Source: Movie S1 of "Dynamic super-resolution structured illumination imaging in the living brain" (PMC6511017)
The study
The authors adapt structured illumination microscopy (SIM, a super-resolution method) to the brains of live zebrafish larvae and mice, using adaptive optics to correct optical aberrations and acquisition and registration steps to deal with brain motion.

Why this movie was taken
It tests the method on structural imaging over time in a living mouse brain. Potassium chloride (200 nL at 50 mM), a treatment that depolarises neurons, was injected 50 µm deep through an opening in the cranial window immediately before imaging. The mouse is Thy1-GFP line M; green is cytosolic GFP, which fills the neuron and shows its shape, not its activity. The field shows a dendrite and its spines. Left: deconvolved widefield (dWF); right: SIM of the same field. One frame every 10 min, clock printed from 0 to 170 min. Scale bar 2 µm. The matching still figure gives a depth of 25 µm and images normalised independently; whether the movie is scaled the same way is not stated.

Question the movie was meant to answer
Does the shape or GFP distribution of the dendrite and its spines change over about 3 h after KCl, and how does what is visible compare between the two imaging methods?

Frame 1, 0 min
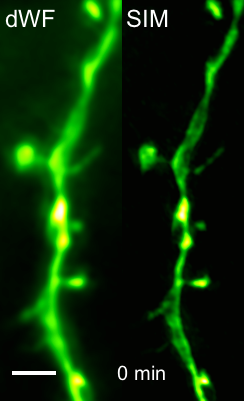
This dendrite is probably an apical tuft branch of a cortical pyramidal neuron, since Thy1-GFP line M sparsely labels such cells and the imaging is shallow. Its spines normally receive excitatory synapses: the head houses the receptors and an actin scaffold, while the narrow neck partly isolates its calcium and signalling molecules from the shaft. Raised extracellular potassium depolarises neurons and can admit calcium through voltage-gated channels and NMDA receptors. Calcium can then remodel spine actin, while strong ionic load can swell dendrites into beads. The experiment asks which response, if any, follows over three hours.

At 0 min the dendrite is continuous and carries varied protrusions: a large bulbous head on a thin neck, a shorter spine with an elongated head, and slender filopodium-like processes. Two GFP-rich swellings sit along the mid-shaft, joined by a narrower segment. Faint GFP arcs already outline a GFP-poor space beside that segment and another beside the lowest spine, so the cytosol is bulging around, or looping past, something that excludes GFP. The swellings could be early beading, normal varicosities, or spines pointing along the optical axis; because KCl went in before this frame, there is no untreated baseline to decide. SIM resolves the fine processes, the arcs and uneven cytosolic GFP within the shaft and large head, which dWF blurs. The dim patches possibly mark organelles excluding GFP, though reconstruction may contribute.

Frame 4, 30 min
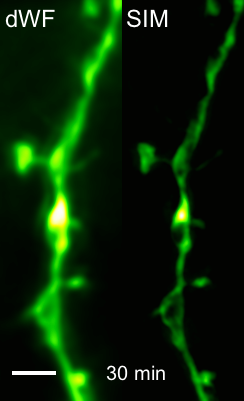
The dendrite remodels locally and does not collapse into a chain of beads. The lower shaft bulges out at the base of the left-hand filopodium-like process, and a GFP-poor compartment enlarges there from a small gap at 10 min to a cavity roughly half a micron wide by 30 min. The cytosol is left as a thin rim. dWF shows the same bulge with a dimmer centre, so the cavity is unlikely to be purely a SIM artefact. A swollen mitochondrion or ER, or a vacuole, could exclude GFP this way, possibly after ionic or calcium load; a looping process is an alternative.

The process at the bulge shortens to a stub, and the fainter one below it is no longer visible. The large spine head changes from rounded to wedge-shaped while keeping its neck, consistent with actin turnover. GFP in the lower mid-shaft swelling falls relative to the upper one, which persists. Without an untreated control, KCl cannot be assigned as the cause.

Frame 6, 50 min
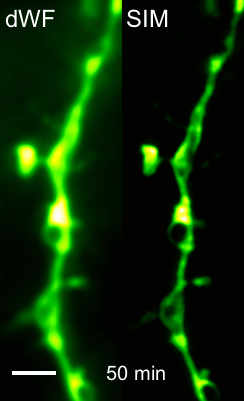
The dendrite now shows clear GFP-poor compartments at several sites, so the remodelling is wider than one bulge. Between the two mid-shaft swellings, the space that was only partly outlined in the first frames widens from roughly half a micron at 30 min to about 0.9 µm at 50 min, rounds up and pushes out a thin cytosolic rim. The space beside the lowest spine, also outlined from the start, clears and becomes rounder. dWF shows both, and their smooth roundness favours swollen membrane-bound compartments over looping processes, though cytosolic GFP cannot identify the organelle. In the upper shaft, a round hollow absent at 30 min opens by 40 min, in both methods, and is gone by 50 min, leaving a compact GFP-rich swelling; it may have collapsed or left the focal plane.

GFP also rises in the large spine head relative to the brightest shaft swelling, in both methods, while the neck stays thin. The head may have thickened in depth, or focus may have shifted. A faint process again extends beyond the lower bulge, so its earlier shortening was not lasting, and another faint process, above the large spine, now appears to reach the shaft. Ionic load could drive the swelling, but light damage remains possible.

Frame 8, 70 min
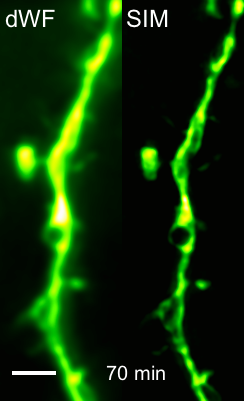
The dendrite now handles its GFP-poor compartments differently from site to site, so they are not all swelling together. The mid-shaft cavity stays round and close to 1 µm across in every frame, which suggests a stable, possibly membrane-bound compartment. The lower bulge instead turns angular by 60 min; by 70 min its cavity is narrow and divided into smaller gaps, although the bulge's outline stays about 1 µm wide beside a better-defined shaft. Its contents may be dividing or moving rather than deflating, but a folded process is plausible again there, weakening the earlier preference for a swollen organelle.

The shaft's cytosol also redistributes. The compact upper swelling fades, then a longer GFP-rich stretch appears there; the swelling below the lower bulge disperses, and the brightest one tapers and by 70 min stands out much less from the rest of the shaft. Moving cytoplasm, local volume change or refocusing could do this, and it argues against progressive beading.

The large spine head becomes notched, then blunter. Its GFP slips only a little relative to the brightest swelling and stays well above its level of the first 40 min, so the earlier rise against that swelling persists; the rest of the shaft brightens around it by 70 min. The short right-hand spine becomes more compact, possibly through actin turnover or tilting out of focus. The thin process below the bulge, out of view since 30 min, is visible again.

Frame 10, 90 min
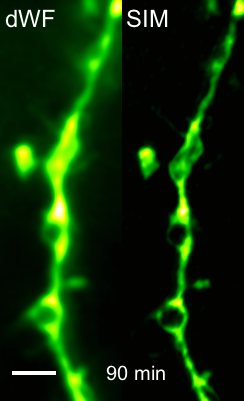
The dendrite clears and enlarges its lower GFP-poor compartment, so the subdivision at 70 min was not lasting. The gaps there merge into one angular cavity by 80 min, which rounds up to about 1 µm by 90 min. GFP-rich cytosol now caps it above and below, as if a pressurised compartment were displacing cytoplasm along the shaft. This makes the folded process suggested at 70 min less likely and again supports a swollen organelle or vacuole, though refocusing could contribute. The neighbouring mid-shaft cavity roughly keeps its size.

Farther up, the shaft beside the large spine widens steadily into a lozenge with several dim compartments, while the segment above it thins and loses GFP. Cytoplasm may be shifting locally, or that segment may be leaving focus.

The large head draws out a tail, then becomes kite-shaped; the short right-hand spine lengthens again, so its compaction was transient. The faint filopodium-like process above the lozenge appears to reach the shaft, as it did at 50 min. It is therefore more likely a thin process passing in and out of focus than one newly grown.

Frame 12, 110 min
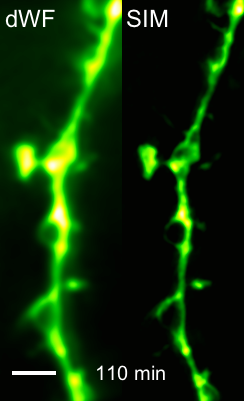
The dendrite's lower compartment loses its tight ring. By 100 min the shaft beside it runs straight, both GFP-rich caps have dispersed, and a GFP-rich spot sits farther down, lengthening by 110 min. The upper rim becomes an arm continuous with the filopodium-like process, while the lower rim thins until it only just closes around a longer dark area. The compartment therefore seems to persist while cytosol drains from around it, though a looping process shifting through focus would look similar; the 90 min preference for a pressurised compartment is weaker. The mid-shaft cavity keeps its size as its rim dims, so the two sites still behave independently.

The shaft lozenge shortens and GFP concentrates at its corner facing the large spine, whose neck now shows in both methods. The head broadens with a notch facing the neck, then becomes a wedge, consistent with actin turnover or tilting. The upper shaft regains GFP and width, so its earlier thinning was reversible or focal. The faint process above the lozenge no longer reaches the shaft, giving no support for lasting growth.

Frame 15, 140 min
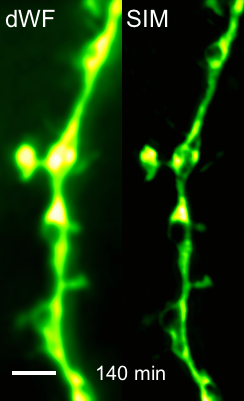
The dendrite reopens a GFP-poor compartment in its upper shaft, at the place where a hollow of similar size showed at 40 min and then vanished. Small gaps there at 120 min become one round cavity about 0.8 µm across its rim by 130 min, which persists at 140 min while dWF shows the shaft broadening. This recurrence suggests that the site itself is prone to such compartments, with an organelle or vacuole swelling again or returning along the shaft, although a structure that stayed there and came back into focus would look the same.

The lower compartment regains a thin rim by 120 min and is round at 140 min, with a second gap below it. The ring now looks separate from the faint process beyond, which weakens the looping-process reading and suggests that any drainage at 110 min was reversible. Beside the mid-shaft cavity, which is slightly narrower by 140 min, GFP gathers in a wedge above while the swelling below spreads out, consistent with shifting cytoplasm.

The large spine head rounds up, brightens and keeps a tail. The short right-hand spine first becomes compact, then shows a stalk joined to the shaft, probably by tilting into focus, though its neck may have thickened.

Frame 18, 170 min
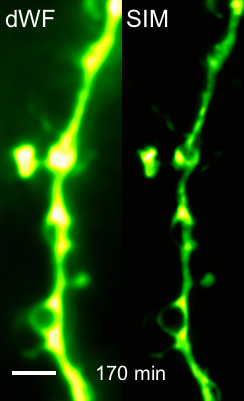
The dendrite enlarges its lower GFP-poor compartment as the upper-shaft one closes and the mid-shaft one narrows, so these cavities change reversibly and not in step. The lower rim, closed but faint at 150 min, thickens by 170 min around a cavity about 1 µm wide, its largest yet, and dWF shows it too. GFP-rich caps again flank it as at 90 min, favouring a swelling organelle or vacuole over a looping process, though refocusing could contribute. The upper cavity is still round at 150 min with the shaft arching over it, then fades at 160 min to a small gap as the shaft narrows, probably by deflating or moving out of focus. The mid-shaft cavity flattens against the shaft to about 0.7 µm across, its first clear reduction after more than an hour near 1 µm.

GFP beside the large spine gathers into a cup around a hollow. The spine head lengthens and becomes notched; its neck drops out in SIM but stays faintly visible in dWF. The short right-hand spine's stalk also fades, making lasting neck thickening unlikely. The thin process below the lower bulge can now be followed to the shaft and ends in a small bulb.

After almost three hours the shaft remains continuous, with local remodelling but no progressive beading; KCl's contribution remains unresolved without a control.

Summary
This dendrite, probably from a cortical pyramidal neuron, carries spines whose heads normally house excitatory synapses and whose actin allows shape changes. KCl can depolarise the cell, admit calcium and load ions and water, so both actin and cytoplasmic volume could respond.

The dendrite remodelled locally but stayed continuous from 0 to 170 min. GFP-poor compartments with thin cytosolic rims changed at several sites, two of them faintly outlined already at 0 min. The lower one grew from about 0.4 to 0.5 µm by 30 min, was subdivided at 70 min, round at 90 min, only thinly rimmed at 110 min and largest, about 1 µm, at 170 min. The mid-shaft one rounded up by 50 min, stayed near 1 µm until about 130 min and narrowed to about 0.7 µm by the end. An upper-shaft cavity opened at 40 min, vanished by 50 min, reopened at the same place by 130 min and nearly closed by 170 min.

GFP-rich stretches formed and dispersed around these sites, and the brightest mid-shaft swelling came to dominate the shaft less. The large spine persisted while its head went from rounded to wedge, kite and notched shapes; its GFP, relative to that swelling, rose at 50 min and stayed higher.

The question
The movie partly answers it. Shape and GFP distribution clearly change: compare 0, 40, 50, 90, 110, 130 and 170 min. The shaft forms cavities and GFP-rich caps, and spine heads change shape, without progressive beading. In mouse cortex, dendrites beaded by spreading depolarisation can recover within 3 min [PMC3137632], so a brief beading between frames would be missed. Each frame appears scaled to its own brightest region, so only relative GFP levels can be compared; some changes in brightness, necks and thin processes may also reflect focus.

SIM resolves thin rims, hollows and notched heads that dWF blurs, most clearly at 90 and 170 min. dWF confirms the larger cavities and, at 170 min, retains a faint large-spine neck that SIM loses. With no pre-injection frame or vehicle control, the movie cannot show that KCl caused these changes.

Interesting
1. Cavities recur at fixed places: the upper-shaft one is present at 40 min, absent at 50 min and present again at 130-150 min, and the lower one thins its rim at 110 min and is tightly ringed again at 170 min. A recurrently swelling organelle or vacuole could do this; a looping process or refocusing remains possible. Confidence in recurrence is moderate, in organelle identity low. Z-stacks with membrane, ER and mitochondrial markers, then correlated electron microscopy, would test it.

2. GFP-rich caps flank the lower cavity when it is widest (90, 170 min) and are dispersed at 110 min. The compartment may displace cytoplasm and perhaps hinder diffusion along the shaft. Confidence is moderate for the association, low for the mechanism. Photoactivating GFP on one side and measuring its spread past the cavity, with a volume marker, would test it.

3. The large spine persists while its head repeatedly changes shape and its neck stays thin when visible. Actin may be remodelling within a stable spine, although tilting could contribute. In mouse visual cortex imaged without stimulation, most spines also persisted over 1 to 4 h while head geometry was highly dynamic [PMC8903838], so KCl is not needed to explain this. Confidence is moderate for persistence, low for cause. Volumetric imaging with actin and postsynaptic markers, comparing KCl, vehicle and imaging-only mice, would test it.

